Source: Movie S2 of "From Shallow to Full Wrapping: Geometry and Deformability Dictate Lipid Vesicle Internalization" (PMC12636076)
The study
The authors make giant unilamellar vesicles (GUVs, closed lipid membranes with no cell inside) of different sizes and let small ones adhere to large ones. A nonadsorbing polymer, polyacrylamide (0.25 wt %), makes the membranes attract each other by depletion. They combine imaging with simulations to ask how adhesion, membrane bending and vesicle geometry set the shapes of a vesicle pair.

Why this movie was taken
It follows one pair over time, with the polymer in the solution outside the vesicles. The small vesicle has a reduced volume of 0.89 (1 is a perfect sphere; lower values mean more spare membrane and easier deformation). Confocal fluorescence, single grey channel: the signal is from the vesicle membranes, and overlapping membranes look brighter. Single panel; printed clock in seconds, starting at 0.0 s and reading 9.8 s in the last usable frame. Scale bar 10 µm. The paper does not identify the other bright spots or objects in the field.

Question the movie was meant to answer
How do the position and shape of the small vesicle, and the shape of the large one, change over time as they interact?

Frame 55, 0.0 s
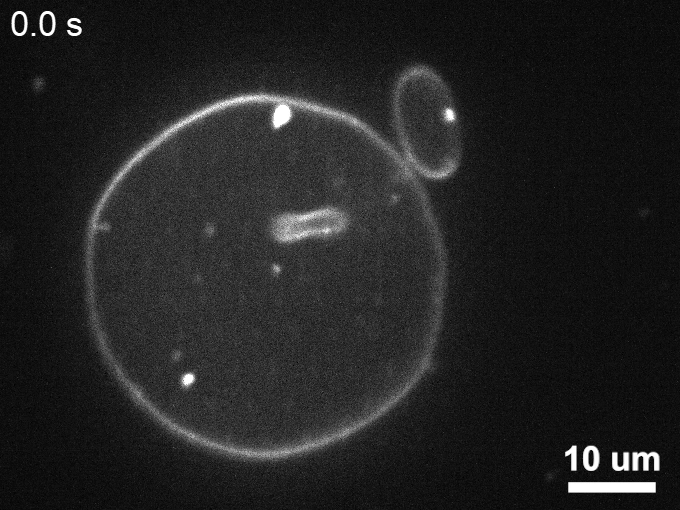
The system is two closed lipid bilayers with no cell inside, so whatever happens follows from membrane mechanics alone. Polyacrylamide in the outside solution does not bind lipid. Where two membranes come closer than roughly a coil's size, the polymer is excluded from the gap, and its osmotic pressure outside pushes them together. Growing the contact gains adhesion energy, but the membranes must bend to conform, within limits set by nearly fixed area and enclosed volume. The movie asks how this one pair settles that trade-off.

At the start, the pair has barely engaged. The small vesicle, about 13 by 7 µm, is elongated, as expected for a free prolate vesicle with a reduced volume of 0.89, although an oblate seen edge-on would give a similar outline. It meets the large vesicle, about 41 µm across, only near one end, and a wedge of outside solution still separates the rest of its facing side. The large membrane shows no obvious wrapping at the contact. Its outline is slightly uneven, with flatter stretches and a shoulder near the contact, so it probably has some spare area and low tension; this could be thermal undulation rather than a response to adhesion.

Inside the large vesicle lie a tube-like membrane body and bright spots, probably trapped vesicles and lipid aggregates; the paper does not identify them. The small vesicle carries a bright body of its own, at the wall facing away from the large one.

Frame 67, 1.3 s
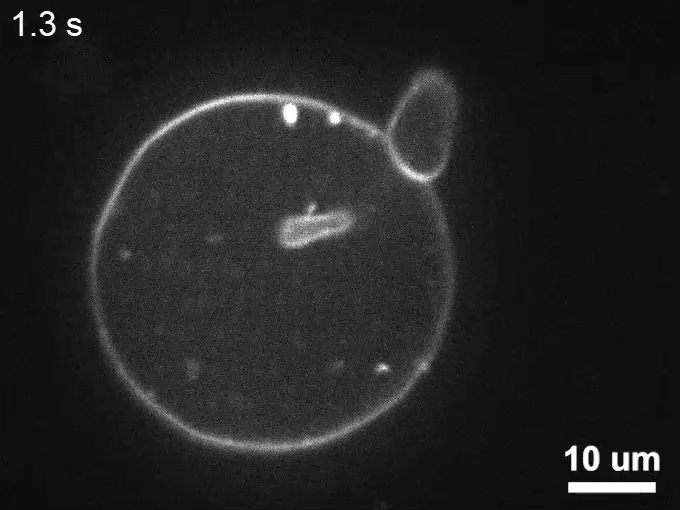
Depletion adhesion is now strong enough to bend both membranes, and the large vesicle has begun to wrap the small one. For about the first 0.6 s the contact stays small. From about 0.8 s it spreads quickly around the small vesicle's near end, reaching a patch roughly 7 µm across by 1.3 s. The two apposed bilayers add their signals there, so the patch is brighter than either membrane alone.

The large membrane dents inward at the patch and kinks at its edges, which supports the earlier guess that it has spare area. The small vesicle deforms too: its adhered side bulges into the large one and its lower end narrows. Rather than lying down along its flank, it turns its long axis more toward the large vesicle's surface normal, probably because wrapping the already touching end pulled it round.

The slow start probably reflects drainage of solution from the wedge, or a chance undulation widening the contact. Both outlines remain closed, with no sign of fusion.

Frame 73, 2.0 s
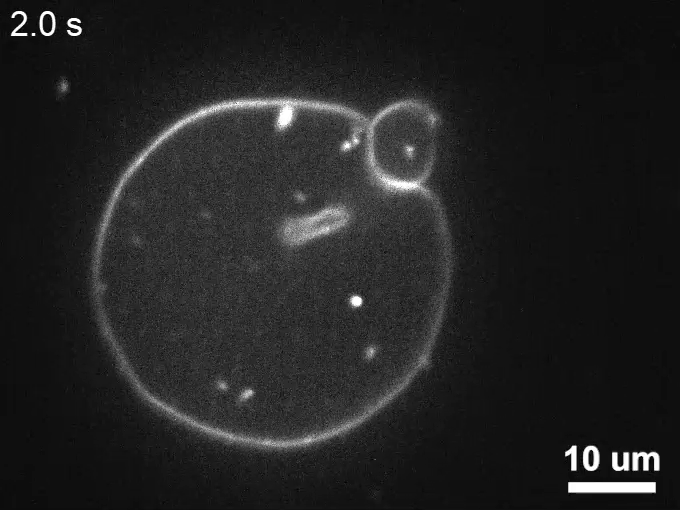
Wrapping continues, and the small vesicle sinks deeper into the large one while changing shape. The adhered arc lengthens from about 7 to 12 µm, taking the contact from roughly a quarter to over 40% of the small vesicle's outline. The spread looks fairly steady. Depletion attraction is apparently still paying for the bending: the large membrane forms a deeper pocket, with rounded shoulders where it turns away from the small vesicle. Supplying that pocket probably uses up spare area, and the large vesicle's section, steady until wrapping began, now shrinks by nearly 3%.

The small vesicle's outline shortens by about 2 µm to under 10 µm while it widens by nearly 1 µm, so the area of its section falls only about 5%. Tilting an unchanged prolate out of the focal plane would shorten the section without widening it, so this vesicle is truly being reshaped. In theory, a soft prolate vesicle becomes oblate as wrapping approaches half of its area (PMC9933614), because a flatter body offers more membrane to the contact; that may be happening here. Some tilt probably adds to it: the free end blurs into a hazy dome before a sharp edge appears closer to the contact, as if that end has moved out of the plane.

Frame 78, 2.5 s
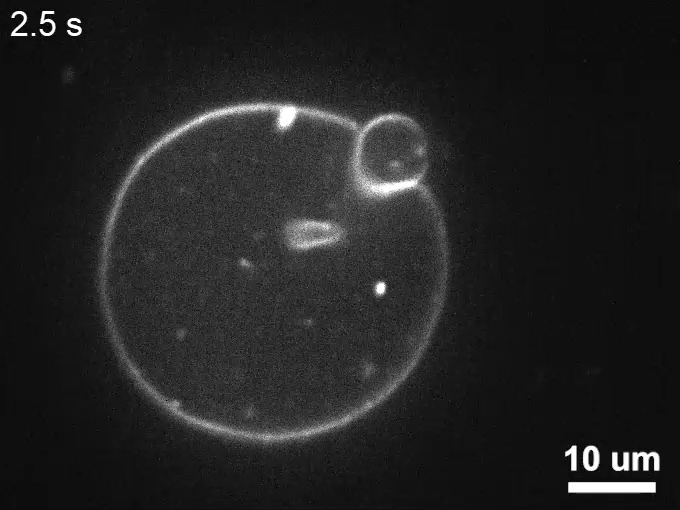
Wrapping has slowed, while the small vesicle keeps rounding in section and settling inward. The adhered arc lengthens only slightly from about 12 µm, and the distance between its edges barely changes, at just over 9 µm. Depletion attraction may therefore be nearing balance with bending and the limited spare membrane, at least in this plane.

The small vesicle's outline gradually changes from about 10 by 8 µm to 9 by 8.4 µm. That is wider than the 7 µm waist of the free vesicle, so its shape has changed even if tilt contributes to the shortening. With nearly fixed area and volume, this vesicle cannot have become a sphere, so its spare membrane must lie outside this section. A shape bulged or flattened out of the plane would fit, and theory for soft vesicles predicts oblate shapes at partial wrapping (PMC9933614). The contact's lower side straightens and brightens, while its inner corner blurs, probably because the pocket wall slopes through the optical section.

The large vesicle's outline shrinks by about 3% again. A floppy, slightly flattened vesicle would draw in its equator as wrapping takes up its spare membrane; a small change of focus could also contribute.

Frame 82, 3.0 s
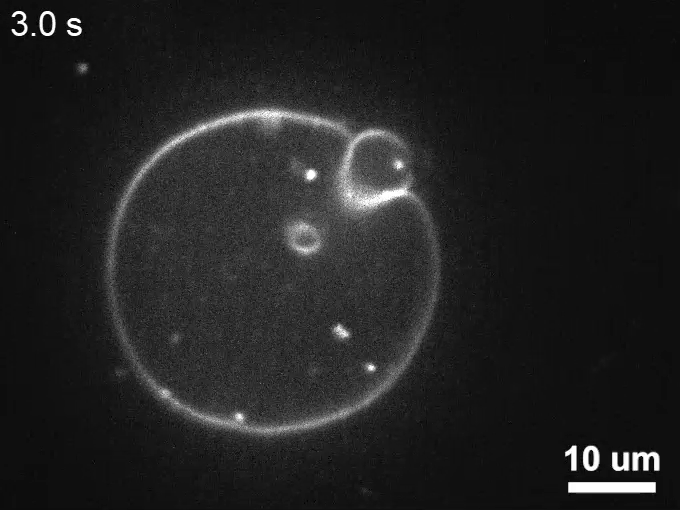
The small vesicle settles a little further into its pocket, and its section changes from nearly round to a rounded wedge pointing into the large vesicle. The two adhered sides flatten and meet at a tighter inner corner, while the free side stays arched. The contact arc grows only slightly, to roughly 13 µm or a little more, about half of the outline, as the pocket mouth narrows slightly, so wrapping is probably still slow. Depletion attraction may be drawing the spare membrane of both bilayers into this contact, with the bending cost concentrated at the corner. The corner is broad and hazy, though, so part of the wedge could come from cutting obliquely through a sloping wall.

The large vesicle's section shrinks by another 4%, making about 9% since wrapping began. Water cannot leave that fast, but it need not: by my estimate, taking about 100 µm² of spare membrane from a slightly flattened vesicle would round it up and narrow its equator by this much, and the half-wrapped small vesicle has claimed about that area. A second pair filmed for the same paper also shows the large outline narrowing as wrapping proceeds. A shift of focus may add to it, since an aggregate beside the large membrane fades at the end of the interval. Inside, the tube-like body shortens to a ring, probably seen more end-on. Both outlines remain separate.

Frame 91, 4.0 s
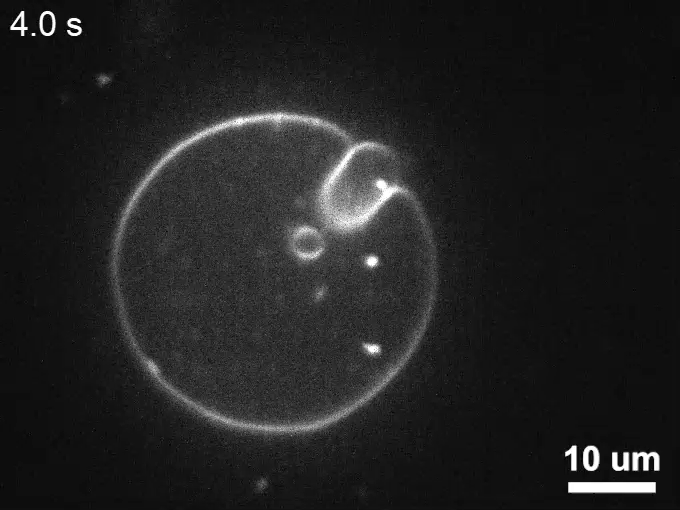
The small vesicle plunges deeper into the large one and is now pointing inward end-first, along the large vesicle's surface normal. It changes little until about 3.3 s. Its inner end then extends quickly, and by 4.0 s its section measures roughly 10.5 by 6.5 µm. The bright double-bilayer contact lengthens from about 13 to 18 µm, covering nearly two-thirds of the outline, while the pocket mouth narrows from about 9 to 7 µm.

The plunge begins as wrapping passes about half of the visible outline. Theory for soft vesicles predicts a change at that point, from a flattened shape back to a prolate with its long axis perpendicular to the membrane, because the rim can then close over a narrower waist. It also predicts an energy barrier to such changes of shape and orientation (PMC9933614). A pause followed by a quick plunge fits that picture, though the movie does not report energies. The long axis swinging back into the focal plane could produce part of the same change. The 2.5 s suggestion of near balance was premature: adhesion still outweighs bending cost.

The inner end stays hazy, so some slope remains. The dimmer outer cap is still unwrapped, and the large vesicle's section shrinks by nearly 3%, mostly before the plunge.

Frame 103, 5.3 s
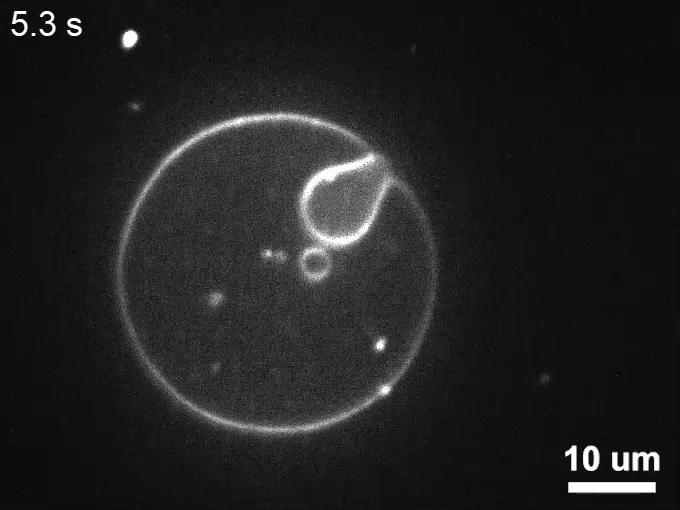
The large vesicle has nearly engulfed the small one, which is now reshaped into a teardrop with its narrow end at the pocket mouth. The bright double-bilayer contact lengthens from about 18 to 27 µm, covering roughly 90% of the visible outline. The mouth narrows progressively from about 7 to just over 3 µm, and the outer cap sinks almost flush with the large vesicle's surface.

This is real deformation: the inner end is now sharp, and no flat cut through a convex ellipsoid would give these slightly concave flanks. The inner bulb widens from about 6.5 to 8 µm while the outer end tapers, so enclosed fluid has probably moved inward as depletion attraction drew the rim closed. The small vesicle's spare membrane permits this. Taken as a body of revolution, the teardrop encloses roughly 310 µm³, close to the starting outline taken as a prolate, so the plane probably now runs near its axis. At the neck, opposite curvatures partly cancel, which may limit the bending cost.

The large vesicle's outline stays near 36–37 µm across, so focus drift explains little here. A small uncovered cap remains visible in this plane; there is no evidence of neck scission or fusion.

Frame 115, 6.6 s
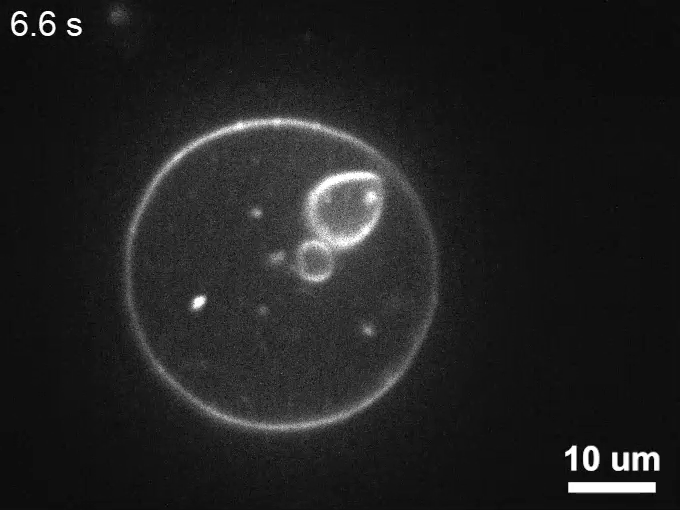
The large vesicle completes engulfment as far as this section can show: the pocket mouth narrows from about 3 µm to a point by 6.0–6.2 s. The small vesicle's pointed outer end then withdraws quickly, leaving a blunter, egg-shaped outline about 10 by 8.5 µm by 6.6 s. A gap of lumen, roughly 2 µm from membrane to membrane, opens between it and the large membrane in this plane from about 6.5 s. The bright rim closes all round, consistent with a nearly complete double-bilayer wrap. Its outward side is dimmer, but so is the parallel stretch of the large membrane, which is only about half as bright as that rim.

Closing the mouth adds the last adhesion area. Once the rim no longer stretches the outer end into a neck, bending elasticity probably rounds the small vesicle, within what its spare area allows.

However, the large vesicle's section shrinks about 2% as an outside aggregate blurs, so the plane has probably shifted. A narrow neck could persist out of plane or below resolution, and scission is not shown. A bright body at the closing mouth moves back into the small vesicle's interior. It is probably part of that vesicle's own contents, since bright bodies have been seen within its outline since 0.0 s; its identity is unknown.

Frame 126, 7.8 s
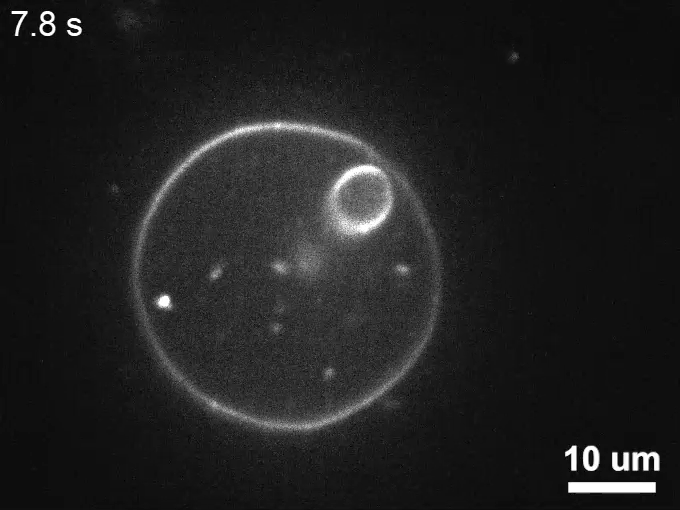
The small vesicle stays inside the large one as a closed, wrapped body, and no further wrapping is evident. Its rim stays brighter than the large membrane all round, about double even on the dimmer outward side, which still fits a double bilayer.

The section changes from an egg to a slimmer ellipse of about 10 by 7 µm by 6.8 s, then gradually to a near-round 8 by 7 µm. Losing both length and width at nearly fixed volume indicates tilting or an off-centre cut; the inner wall blurs and the neighbouring ring loses focus, which fits. The rounding attributed to bending elasticity at 6.6 s is therefore uncertain.

The gap that opened after closure narrows from about 2 µm to 1 µm or less, and the wrapped vesicle ends almost touching a slightly flattened stretch of the large membrane. Its section moves outward by more than 1 µm, while diffusion of something this large would be expected to carry it only a few tenths of a micrometre. Slow flow, the changing plane, or a hidden neck could explain that. Bright bodies move within its outline between about 7.3 and 7.7 s, probably its trapped contents. Neither scission nor fusion is shown.

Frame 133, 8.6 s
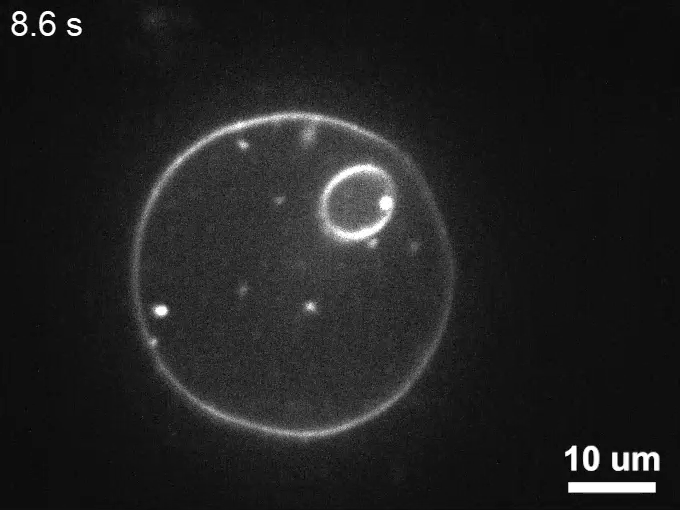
The fully wrapped small vesicle stays closed and separates from the large membrane again in this plane, which weakens, without excluding, the idea of a short neck holding it there. A gap of about 1 µm or less widens to roughly 2.5 µm, mostly after 8.2 s. The small vesicle itself moves inward by under 1 µm, probably by diffusion or slow flow. Much of the widening reflects the optical section moving closer to the large vesicle's equator, as its section grows about 6%, to 37 µm. The large membrane shows no inward pit beside the gap, but a thin tether or an out-of-plane neck could still be missed.

The small vesicle's section recovers from about 8 by 7 to 9 by 8 µm, supporting the off-centre reading at 7.8 s rather than swelling. Its closed bright rim still fits a double bilayer.

A bright body comes back into focus within its outline at 8.2 s and reaches the outward-facing wall by 8.4 s. This is probably one of the trapped or membrane-bound bodies seen inside this vesicle before.

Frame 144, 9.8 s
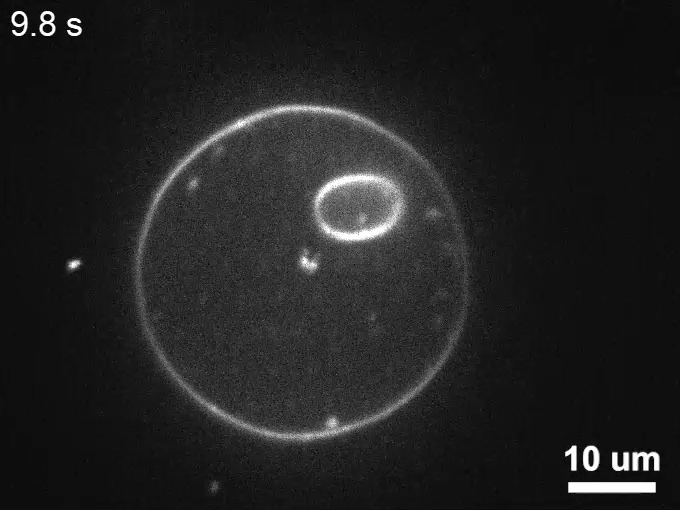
The small vesicle remains fully wrapped inside the large one, with no reopening or fusion visible, so engulfment lasts to the end of the usable movie. Its rim stays closed and brighter than the large membrane, as expected for a double bilayer.

The small vesicle's section lengthens gradually from about 9 by 8 to 10 by 7.5 µm, most clearly after 9.6 s, as its long axis turns oblique to the nearby large membrane. An elongated body tilting back into the plane fits best; some shape relaxation is possible. Rotational diffusion would turn something this large only a few degrees in this time, so weak flow or drift probably helps.

The gap widens to about 4 µm, although the small vesicle's centre moves under 1 µm. The large section grows about 3% and becomes rounder, so the plane is probably still approaching its equator. This further weakens the short-neck idea, but an out-of-plane tether remains possible. The bright body at the small vesicle's wall leaves focus by 9.1 s.

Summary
Two closed lipid bilayers, with no cell machinery, carry out an engulfment driven by polymer depletion. Polyacrylamide excluded from the gap pushes the membranes together, and wrapping advances while the adhesion energy gained exceeds the bending cost and spare membrane lasts. At 0.0 s an elongated small vesicle touches a slightly uneven large one near one end. From about 0.8 s the contact spreads, bright where two bilayers overlap, and the large membrane dents inward. By 2.0 s the small vesicle shortens and widens in section, and wrapping slows around 2.0–3.0 s while it looks nearly round. From about 3.3 s, with about half its outline wrapped, it plunges in end-first, and nearly two-thirds is wrapped by 4.0 s. By 5.3 s it is a teardrop, about 90% wrapped, with a narrow mouth. The mouth closes at about 6.0–6.2 s. The small vesicle then stays inside, enclosed by a bright, probably double-bilayer rim. A gap of about 2 µm separates it from the large membrane at 6.6 s, nearly closes by 7.8 s, and reopens to about 4 µm by 9.8 s.

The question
The movie answers this partly: clearly for position, less so for three-dimensional shape. The small vesicle moves from outside (0.0 s), through partial wrapping (2.5, 4.0 s), to inside (6.6–9.8 s). Its outline goes from elongated to near-round, wedge, end-first ellipse, teardrop (5.3 s), then closed ellipse. The widening by 2.0–2.5 s, beyond the free vesicle's waist, and the teardrop's concave flanks show real deformation; tilt probably adds to the first, and the small round outline near 7.8 s is probably an off-centre cut. The large vesicle indents, forms a deep pocket, closes over it and ends rounder. Its section is steady at 41 µm until wrapping starts, then narrows to about 36.5 µm by 5.3 s, as expected if wrapping takes up its spare membrane. The later dip to 35 µm and return to 38 µm are probably changes of plane. A residual neck cannot be excluded.

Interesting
1. The wrapped vesicle may have been cut free. The gap of about 4 µm at 9.8 s favours this. In the paper's companion pair (small vesicle of reduced volume 0.98), the engulfed vesicle instead stays against the large membrane at one point through most of the rest of that movie. A tether could still lie out of plane; low confidence. Z-stacks, or bleaching the large membrane and watching whether the wrap's fluorescence falls through lipid exchange, would test it.

2. Wrapping comes in stages: a delay, a fast spread, a slowdown, then a plunge. Theory for soft vesicles predicts prolate, then oblate near half wrapping, then an end-first prolate, with energy barriers to the shape changes (PMC9933614); the widening, pause and plunge fit. Moderate confidence in the timing and in real reshaping, low in the oblate stage, because the third dimension is unseen. Fast volumetric imaging of many pairs, varying reduced volume and polymer concentration, would test it.

3. Engulfment may use up the large vesicle's slack. The wrap takes roughly 5% of its membrane by my estimate, enough to round up a slightly flattened vesicle and narrow its equator from 41 to 37 µm. The companion pair's large vesicle also narrows, by about 13%, while wrapping proceeds, then holds steady; moderate confidence. Equatorial fluctuation analysis before and after, or micropipette-controlled tension, would test whether tension rises.

